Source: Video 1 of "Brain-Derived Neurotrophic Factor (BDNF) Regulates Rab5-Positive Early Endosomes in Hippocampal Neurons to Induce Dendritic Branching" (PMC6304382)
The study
The authors use cultured hippocampal neurons from embryonic rats to ask whether the growth factor BDNF affects early endosomes carrying the small GTPase Rab5, in dendrites and cell bodies.

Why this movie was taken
It is a photobleaching (FRAP) recording of a primary dendrite of a live neuron treated with BDNF (50 ng/ml). The neuron expresses EGFP-Rab5 (green), which labels Rab5 both in the cytosol and on endosome-like particles. A selected area is bleached at full laser power, and the recording covers the time before, during and after bleaching. Single panel, confocal, 60X objective; images about 7.3 s apart, for about 300 s. No clock or scale bar is visible in the two frames seen. Arrowheads added by the authors mark individual particles they followed; the caption lists white, cyan and yellow, but a reddish one appears in the last frame and its meaning is unsure.

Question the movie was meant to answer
What happens to EGFP-Rab5 fluorescence, diffuse and particle-like, in and around the bleached part of the dendrite, and how do individual particles behave over time?

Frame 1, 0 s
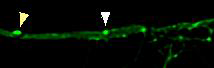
This dendrite holds EGFP-Rab5 in two exchanging pools. Rab5 is a small GTPase: when GTP-loaded it sits on early endosome membranes, where it recruits effectors that drive tethering and fusion. After GTP hydrolysis, GDI can extract it into the cytosol, where it is free to diffuse. In neurons generally, early endosomes receive internalised receptors, including BDNF-bound TrkB, and move along dendritic microtubules with dynein and kinesins, often with long pauses.

Bleaching separates these behaviours. Diffuse fluorescence should return quickly as unbleached cytosolic Rab5 diffuses in, whereas bright particles should reappear only by travelling in, by exchanging bleached Rab5 for fluorescent protein, or by forming anew.

At this moment the main shaft appears unbleached: diffuse Rab5 fills it with no clear bleached segment, so this is probably the baseline. Two marked particles, well separated along the shaft, and a third, unmarked one where the shaft thins, stand out almost equally strongly against the cytosolic signal. This is consistent with Rab5 concentrated on endosomes, though each could be a cluster below the resolution limit. Fainter particles lie between and beyond them, and others dot the thin neurites that cross or branch nearby. The neuron has already received BDNF, but one frame cannot reveal its effect, nor which particles are mobile.

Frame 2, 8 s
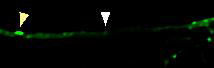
The bleaching laser has destroyed EGFP fluorescence in the dendrite's middle stretch, so both Rab5 pools there have gone dark together: the diffuse signal is almost lost, along with the white-marked particle, its fainter neighbours and the bright particle where the shaft thins. The Rab5 and its endosomes are probably still in place, since bleaching damages the fluorophore; transport away would not also empty the cytosol.

Diffuse Rab5 also dims outside the darkest stretch, fading gradually toward it. Probably unbleached Rab5 is diffusing in while bleached Rab5 spreads out, although stray laser light or a lower detection level could contribute, because neurites beside the shaft lose most of their signal too. The yellow-marked particle stays bright and nearly stationary as the surrounding cytosol dims. This fits membrane-bound Rab5 exchanging more slowly than cytosolic Rab5 diffuses, though this particle also lies farther from the bleach and is bright enough to saturate, which would hide a modest loss.

Bleaching may still be under way, so this is not necessarily where recovery starts. Any bright particle later found in the dark segment must have gained fluorescent Rab5 or arrived from elsewhere.

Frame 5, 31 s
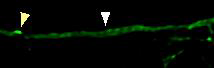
Cytosolic EGFP-Rab5 has refilled the bleached dendrite, while the white-marked particle has not regained its former brightness. The loss first deepened and spread until about 15 s. Bleaching probably continued, but detection or focus may also have dropped: at 15 s the yellow-marked particle and the separate neurites dim as well, and the particle is back to its 8 s level by 23 s. Diffuse Rab5 then returned weakly from both flanks by 23 s, with the middle still dark, and filled the whole shaft by 31 s. Entry from both ends fits diffusion of unbleached, probably GDI-bound Rab5 better than one-way motor transport.

The final jump is more than diffusion alone should give. Part of the bleached stretch reaches or slightly exceeds its brightness before bleaching, and outshines the flank on the yellow-marked side, within one frame interval, while nearby neurites brighten in the same step. Changed detection or image compression therefore probably contributes, and neither the speed nor the completeness of recovery can be read directly.

The yellow-marked particle stayed in place and bright while the cytosol around it emptied, compatible with slower exchange of membrane-bound Rab5. It is smaller and dimmer at 31 s, perhaps through Rab5 loss, photobleaching or a focus shift. Faint mottling in the refilled shaft is not yet convincing evidence of new endosomes.

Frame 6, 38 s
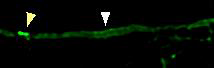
The yellow-marked Rab5 endosome, nearly stationary until now, has begun to move along the dendrite toward the bleached stretch. Its trailing end advances a little and its leading end further, so it stretches into two bright, connected lobes. This uneven advance could come from a motor pulling out a membrane tubule, or from two endosomes too close to resolve beginning to separate. A fainter spot that lay just ahead at 31 s now appears joined to the leading end, so contact with another endosome is also possible, but proximity alone does not show fusion. The particle is bright again, so its dimming at 31 s was probably a focus or detection change rather than lasting Rab5 loss.

Cytosolic Rab5 still fills the bleached shaft without clear further gain. The white-marked site has no distinct bright particle, and the earlier mottling has not sharpened into puncta, so endosomal signal still lags behind the diffuse pool.

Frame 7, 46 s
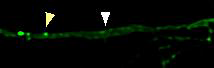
The stretched Rab5 endosome has apparently come apart: most of its signal stays behind in a compact, rounded body, while a smaller bright particle, now yellow-marked, sits about three shaft widths closer to the bleached stretch. A motor-driven carrier pulling away would explain both this directed jump within one frame interval and the rounding of the body left behind. My earlier note implied that the whole endosome was moving, but its main body has stayed nearly in place, so only the leading part seems to have left.

Fission of one endosome and separation of two closely apposed ones remain equally possible. A dimmer spot remains near the former leading lobe, so the traveller's exact origin, and even its identity, rests on linking two frames.

Cytosolic Rab5 shows no clear further gain, and the white-marked site still lacks a distinct particle. Transport of unbleached endosomes therefore offers a route for restoring particles that is separate from cytosolic diffusion.

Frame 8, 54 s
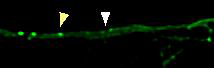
The Rab5 carrier has kept travelling the same way, advancing roughly another two to three shaft widths toward the white-marked site while staying compact and bright. A second large step in the same direction favours motor-driven transport along microtubules over diffusion, and strengthens the earlier linking of this particle between frames. Direction alone does not identify the motor, because dendritic microtubules generally have mixed polarity.

Behind it, the main body remains almost in place, but a second particle, as bright as the carrier, now sits a short way ahead of it. The main body covers about a third less area than one frame earlier and a little over half of its area before bleaching, so it may have released another carrier. The dim spot left near the former leading lobe may instead have moved forward and come into focus or gained Rab5. One interval cannot separate these.

A small punctum also stands out just beyond the white-marked site. It could be the bleached endosome regaining fluorescent Rab5 or a different particle, and must persist to count as recovery. Cytosolic Rab5 shows no clear further gain.

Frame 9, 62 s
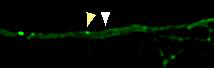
The Rab5 carrier makes its longest step yet, about four shaft widths toward the white-marked site. It stays compact, though somewhat dimmer, and leaves no bright particle at its previous position. It has probably entered the formerly bleached stretch, bringing fluorescent Rab5 on a membrane rather than through the cytosol. If the shaft is 1 to 2 µm wide, an assumption without a scale bar, its speed is roughly 0.5 to 1 µm/s, compatible with microtubule motors.

A faint punctum already lay almost exactly where the carrier now sits, so the carrier may be passing or contacting a resident endosome. Brightening of that resident while the carrier faded is also possible, but less likely given three successive steps in one direction.

The punctum beyond the white-marked site is gone, so it did not represent lasting recovery there. Behind, the main body remains in place, while the particle just ahead of it has dimmed without clearly travelling, which weakens the idea of a second departing carrier.

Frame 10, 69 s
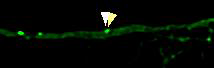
The Rab5 carrier has reached the white-marked site, so a bright particle is back where bleaching erased one, apparently delivered by transport. It advances about three shaft widths in the same direction and leaves its 62 s position without a bright spot. This argues against a resident endosome having simply brightened there. Local recovery by Rab5 exchange is also less likely, because the site lacked a distinct particle one frame earlier.

The carrier is now brighter and larger, perhaps from refocusing, Rab5 recruitment or merging with the faint resident it met at 62 s. Rab5 effectors generally promote endosome tethering and fusion, so it could now dock with the bleached endosome, but that partner is invisible and co-location alone does not show contact.

Behind it, the second particle has brightened and moved roughly one shaft width the same way, while the main body stays put. This revives the second-carrier idea that I discounted at 62 s.

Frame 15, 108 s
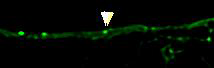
The Rab5 carrier has stopped after its directed run, remaining at the white-marked site for nearly 40 s and drifting back only about a quarter of a shaft width. Motor detachment or tethering to a resident endosome could explain the arrest. It dims by about a third and looks stretched around 85 to 100 s, then becomes rounder and brightens again by 108 s. Docking or fusion with the bleached endosome would fit, but so would a focus change, or two neighbouring particles alternating in brightness. The carrier's enlargement at 69 s therefore needs no lasting Rab5 gain.

Near the stationary main body, the second particle vanishes at 77 s, when that body is slightly larger, reappears close to it at 85 s as it shrinks again, then goes forward, back and forward again. A brief return to the main body is possible. If this is one endosome, opposing motors probably drive its reversals, so my second-carrier idea should not imply a steady departure.

Cytosolic Rab5 gains little. Where the shaft thins, almost exactly where the bleach erased a bright endosome, a punctum sharpens by 92 s and is again distinct at 108 s, with a second just beyond it. No particle is seen travelling to this site, so a resident endosome exchanging bleached for fluorescent Rab5 is a good candidate. In other cells most Rab5 on an early endosome is exchangeable (PMC8106955). Arrival between frames or refocusing could look the same.

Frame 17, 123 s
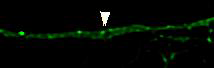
A second Rab5 endosome may now be making a directed run into the bleached stretch, while the first carrier stays arrested at the white-marked site. The particle ahead of the stationary main body edges forward by 115 s. By 123 s its bright signal is gone from there, and a compact punctum lies about five shaft widths further on. If this is the same endosome, it has switched from back-and-forth movement to a motor-driven step slightly longer than the first carrier's longest. But a dimmer spot remains near its last position, and a faint streak already lay where the punctum now appears. Partial separation, or brightening of a resident endosome, therefore remains possible.

The first carrier fades by 115 s and stays dim, drifting back less than half a shaft width. Its brightening at 108 s was therefore temporary and gives little support to docking or fusion. Refocusing, Rab5 loss or acquisition bleaching could explain the dimming. Cytosolic Rab5 shows no convincing further gain.

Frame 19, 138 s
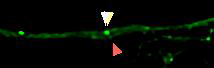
The second Rab5 endosome has apparently caught up with the arrested first carrier at the white-marked site, and the two may have fused. The travelling punctum leaves its 123 s position without a bright spot by 131 s, just as the dim carrier three to four shaft widths ahead brightens and elongates. This fits another motor-driven step and makes my earlier alternative, a resident endosome brightening in place, less likely. By 138 s a single round, brighter particle has moved forward by roughly half a shaft width, and no separate bright particle lies beyond it.

Elongation followed by rounding is what docking and membrane coalescence would produce, and Rab5 effectors are known to drive such homotypic fusion. However, two closely apposed endosomes, refocusing or local Rab5 recruitment would look similar, so the particle must stay single and bright to support fusion.

The main body stays put, while the dim spot ahead of it fades. Cytosolic Rab5 shows no clear gain, so this brightening is confined to the particle.

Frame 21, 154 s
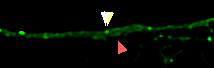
The Rab5 particle at the white-marked site does not stay at its peak: it shrinks slightly by 146 s, and by 154 s its peak is nearly two-fifths lower, though it is still about twice as bright as the cytosol around it. It remains single and in place, so coalescence is not excluded, but its brightness gives no further support. No equally bright particle appears nearby, so departure of the whole endosome is unlikely. The endosome where the shaft thins brightens meanwhile, which argues against dimming across the whole field, but a local focus shift is still possible. Rab5 could also be leaving the membrane through GTP hydrolysis and GDI extraction, or the endosome could be shedding fainter carriers.

A weak spot on the shaft's opposite edge, apparently the one followed by the reddish arrowhead, barely moves by 146 s, then seems to advance about one shaft width. It might be an outgoing carrier, but it was already there at 138 s and is hard to separate from shaft mottling.

Elsewhere, a punctum ahead of the main body strengthens and stays put. The endosome where the shaft thins also creeps forward. Particles therefore change one by one, with no clear cytosolic gain.

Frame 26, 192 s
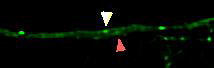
The Rab5 endosome at the white-marked site has persisted: it brightens again by 162 s and stays anchored there through 192 s, shifting only slightly. The dimming at 154 s was therefore more likely a brief focus or detection change than Rab5 release or division. A single lasting particle is compatible with fusion, but a docked or unresolved pair would look the same.

Where the shaft thins, another endosome creeps forward away from the bleached stretch, stretching along the shaft by 177 s and taking longer steps until it has covered about two shaft widths. It is far slower than the first carrier's run, perhaps because of intermittent motor engagement or tethering.

The main body stays put, but the punctum ahead of it fades by 169 s without a traceable departure. The weak reddish-marked spot brightens briefly near 185 s, but its path remains uncertain. Cytosolic Rab5 shows no clear gain.

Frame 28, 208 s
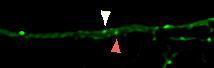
A second Rab5 particle is becoming distinct inside the formerly bleached stretch. The reddish-marked spot stays in place, still diffuse at 200 s, then sharpens into a compact punctum by 208 s, about one and a half shaft widths beyond the white-marked endosome. Because no bright particle is seen travelling in, a resident, bleached endosome acquiring fluorescent Rab5 from the cytosol is a reasonable guess, though refocusing is equally possible and the gain must persist. Its steadiness also weakens my 154 s suggestion of an outgoing carrier.

The white-marked endosome brightens at 200 s, then dims by 208 s as its neighbour sharpens. Transfer of membrane between them is conceivable, but no bridge or moving intermediate is visible, and this endosome has flickered similarly before.

Where the shaft thins, the other endosome keeps creeping away from the bleach by nearly one shaft width, ending elongated along the shaft. The main body stays anchored, and cytosolic Rab5 shows no clear gain.

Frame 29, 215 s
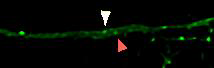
The reddish-marked Rab5 endosome persists for a second frame inside the formerly bleached stretch, nearly stationary but slightly smaller and dimmer. That makes a one-frame flicker less likely and fits a resident or tethered endosome holding fluorescent Rab5. It does not show whether Rab5 came from the cytosol or the particle simply came into focus. The white-marked endosome also stays put and dim, with no bridge between the two, so transfer of membrane gains no support.

Where the shaft thins, the endosome that had been creeping away from the bleach now appears smaller, dimmer and almost one shaft width back toward it. Opposing motors could have reversed it, but loss of signal from its elongated leading end would shift its apparent position in the same way. My earlier description of steady outward creep may therefore have been too simple.

The main body remains anchored, and cytosolic Rab5 shows no clear gain.

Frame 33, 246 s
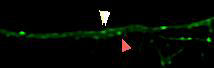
The reddish-marked Rab5 endosome has kept its fluorescence for several frames and now makes a small move away from the white-marked one. It holds position and brightens through 231 s, blurs and lengthens slightly forward at 238 s, then is compact again at 246 s, about half a shaft width further on. A brief motor pull against a tether would fit, though a tubule extending and retracting, or two unresolved particles alternating, could look similar. Its persistence supports a real endosome in the bleached stretch, but not how it gained Rab5.

The white-marked endosome also brightens to 231 s, then fades into a weak streak, drifting slightly backward. Because both particles rise and dim together until 238 s, a shared focus change is likely, and Rab5 transfer between them loses support. A second arrowhead tip now overlaps the white one, perhaps because the authors follow two particles there, but I cannot resolve a pair.

Where the shaft thins, the endosome now stays put. The main body remains anchored, and cytosolic Rab5 shows no clear gain.

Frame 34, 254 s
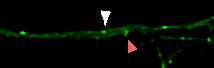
The reddish-marked Rab5 endosome is now moving clearly along the dendrite, so the small advance at 246 s was probably the start of a run rather than a tug against a tether. It travels nearly one shaft width further from the white-marked endosome and leaves no bright spot behind, which makes two fixed particles alternating in brightness less likely. The direction matches the first carrier's, but the step is several times shorter than that carrier's longest, suggesting brief or interrupted motor engagement.

The endosome also changes shape, stretching across the shaft toward its edge with a bright part and a dimmer tail. It could be turning toward a small protrusion or branch there, extending a tubule, or lying beside a second particle; no protrusion is resolved.

The white-marked endosome stays anchored and becomes compact and bright again, so its fading at 246 s was temporary. The main body barely shifts, and cytosolic Rab5 shows no clear gain.

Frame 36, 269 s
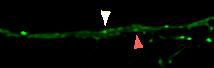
The reddish-marked Rab5 endosome continues along the dendrite in a pause-and-step manner, as expected if motors engage only intermittently. It barely advances by 262 s but draws in its tail, becoming compact inside the shaft. It then moves a little over one shaft width away from the white-marked endosome by 269 s, leaving no comparably bright spot behind. This argues against my 254 s suggestion that it was turning into a protrusion or branch; a retracting tubule or temporarily unresolved second particle fits better. The endosome is dimmer after the step and faint mottling already lay nearby, so its identity is less certain.

The white-marked endosome stays anchored, so the two particles in the bleached stretch behave independently. Where the shaft thins, the endosome shrinks and dims after a slight advance. In the neighbouring thin neurite, a previously faint spot brightens almost in place, through Rab5 recruitment or refocusing. The main body remains anchored, and cytosolic Rab5 shows no clear gain.

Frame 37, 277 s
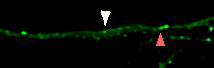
The reddish-marked Rab5 endosome has apparently made a fast run of nearly four shaft widths and reached the endosome where the shaft thins. That endosome stays almost exactly in place, while new bright signal joins its side facing the bleached stretch, forming an elongated, two-lobed body. This step is comparable to the first carrier's longest, so motor engagement would have switched from short, interrupted moves to a sustained pull. Rab5 effectors that tether early endosomes could then hold the pair together, but two lobes show close apposition at most, not fusion.

The link is uncertain. A faint spot remains near the earlier position, and the resident endosome has stretched before, so it could instead have extended backward and recruited Rab5. The body also carries several times more signal above the cytosol than both particles together one frame earlier, so simple addition cannot explain it; refocusing or Rab5 recruitment probably contributes, although both had been brighter earlier. Neighbouring neurite particles dim meanwhile, which argues against field-wide brightening but not against a local focus change.

The white-marked endosome weakens in place, and the main body stays anchored. Cytosolic Rab5 shows no clear gain.

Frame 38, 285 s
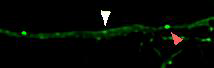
The two-lobed Rab5 body where the shaft thins has become a single round endosome, as expected if the arriving and resident endosomes coalesced. The lobe facing the bleached stretch disappears, leaving only a trace of signal, while the bright particle sits almost exactly where the leading lobe was, slightly further from the bleach. Fused membranes tend to round up, and Rab5 effectors generally promote such homotypic fusion. However, one endosome pulling in a stretched tubule would look the same, as would two endosomes packed below the resolution limit, or the arriving one leaving or losing focus. Its signal looks saturated, so I cannot tell whether Rab5 from both lobes was conserved.

Elongation then rounding was also seen at the white-marked site by 138 s, and brightness there later fluctuated, so shape alone remains weak evidence for fusion. That white-marked endosome is still faint and anchored, as is the bright main body, and cytosolic Rab5 shows no clear gain. Fine neurites below become more visible, so focus may have shifted slightly.

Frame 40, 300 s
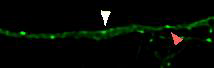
Rab5 endosomes are still being redistributed as the recording ends. Ahead of the main body, a compact punctum appears at the shaft's lower edge by 292 s, then brightens without moving. A fainter patch about one and a half shaft widths behind it fades as it appears, so a short motor-driven step followed by a pause is likely; Rab5 recruitment or refocusing could also explain it. The main body is still bright at 292 s, so fission from it is not evident.

Where the shaft thins, the endosome stays single and round at 292 s, then flattens along the shaft and dims by 300 s. It does not split back into two lobes, which is compatible with fusion, but its variable shape cannot prove it. The white-marked endosome stays anchored and brightens modestly. Another elongated spot sharpens beyond it, where faint signal already lay.

Cytosolic Rab5 thus refilled the shaft early, whereas bright endosomes returned piecemeal, at least partly by transport. Without an untreated neuron, none of this can be assigned to BDNF.

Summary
Rab5 cycles between cytosol and early endosomes, and this dendrite renews the two pools in different ways. At 0 s, EGFP-Rab5 fills the shaft and concentrates on particles. Bleaching is evident at 8 s and the signal falls further until about 15 s. Diffuse Rab5 then returns from both flanks and refills the shaft by 31 s, probably by diffusion, with no clear later gain.

Endosomes return piecemeal. At 38–46 s, a stretched endosome on the unbleached side apparently separates. Its main body stays nearly in place for the whole recording, while a carrier travels to the white-marked site by 69 s and stops, probably after motor-driven transport. A second carrier apparently joins it at 123–138 s, and a particle persists there with fluctuating brightness. Where the shaft thins, a punctum reappears by 92–108 s close to an erased endosome, with no visible arrival, and later creeps onward. From 208 s, another endosome sharpens inside the bleached stretch. It moves on in steps from 246 s and apparently meets the endosome where the shaft thins at 277 s. The resulting two-lobed body rounds up by 285 s.

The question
The movie answers this partly. Diffuse EGFP-Rab5 returns within about 30 s, from both sides (15–31 s). Its speed and completeness cannot be trusted: at 31 s part of the bleached stretch reaches its brightness before bleaching in a single step, and separate neurites brighten with it, so detection or compression probably changed. In the paper's soma recordings, untreated and BDNF-treated, diffuse signal instead rises gradually over many frames. Particle fluorescence recovers later and locally, and the first carrier's run (46–69 s) shows that transport contributes. Two particles gain signal without a visible arrival (by 92–108 s where the shaft thins; 185–231 s for the reddish-marked one). Recruitment of cytosolic Rab5 onto bleached endosomes is therefore plausible but not demonstrated, because refocusing is not excluded. Individual particles pause, run, occasionally reverse, and change shape. Frames at 123–138 s and 277–285 s are compatible with fusion, and those at 38–46 s with fission, but resolution, saturation, focus changes and the 7.7 s frame spacing leave close apposition possible. One treated neuron cannot show an effect of BDNF.

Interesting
First, carriers stop where an endosome sat before bleaching (69 and 138 s). This could mark a docking site, perhaps a resident endosome or a local cytoskeletal trap; dendritic lysosomes, for example, stall at F-actin patches (PMC6669925). Confidence is moderate for the arrest and low for the cause. Two-colour imaging with photoconvertible Rab5, plus actin or synaptic markers, would test it.

Second, the long runs I could follow all go the same way, from the main body's side toward the thinner shaft, whereas Rab5 endosomes in hippocampal dendrites are known to move both ways (PMC2724476). Local microtubule polarity or motor choice could bias transport, but so few runs could agree by chance, and bleached endosomes moving the other way would be invisible, so confidence is low. Faster imaging without bleaching, with the soma located and EB3 comets tracked, would test it.

Third, the stretched endosome divides unequally, sending out a small carrier (38–46 s), and by 54 s the anchored body covers little more than half its original area. This could separate retained from travelling cargo. Confidence is low to moderate, because two apposed endosomes could look the same. Super-resolution imaging with labelled TrkB, with motors inhibited, would test it.

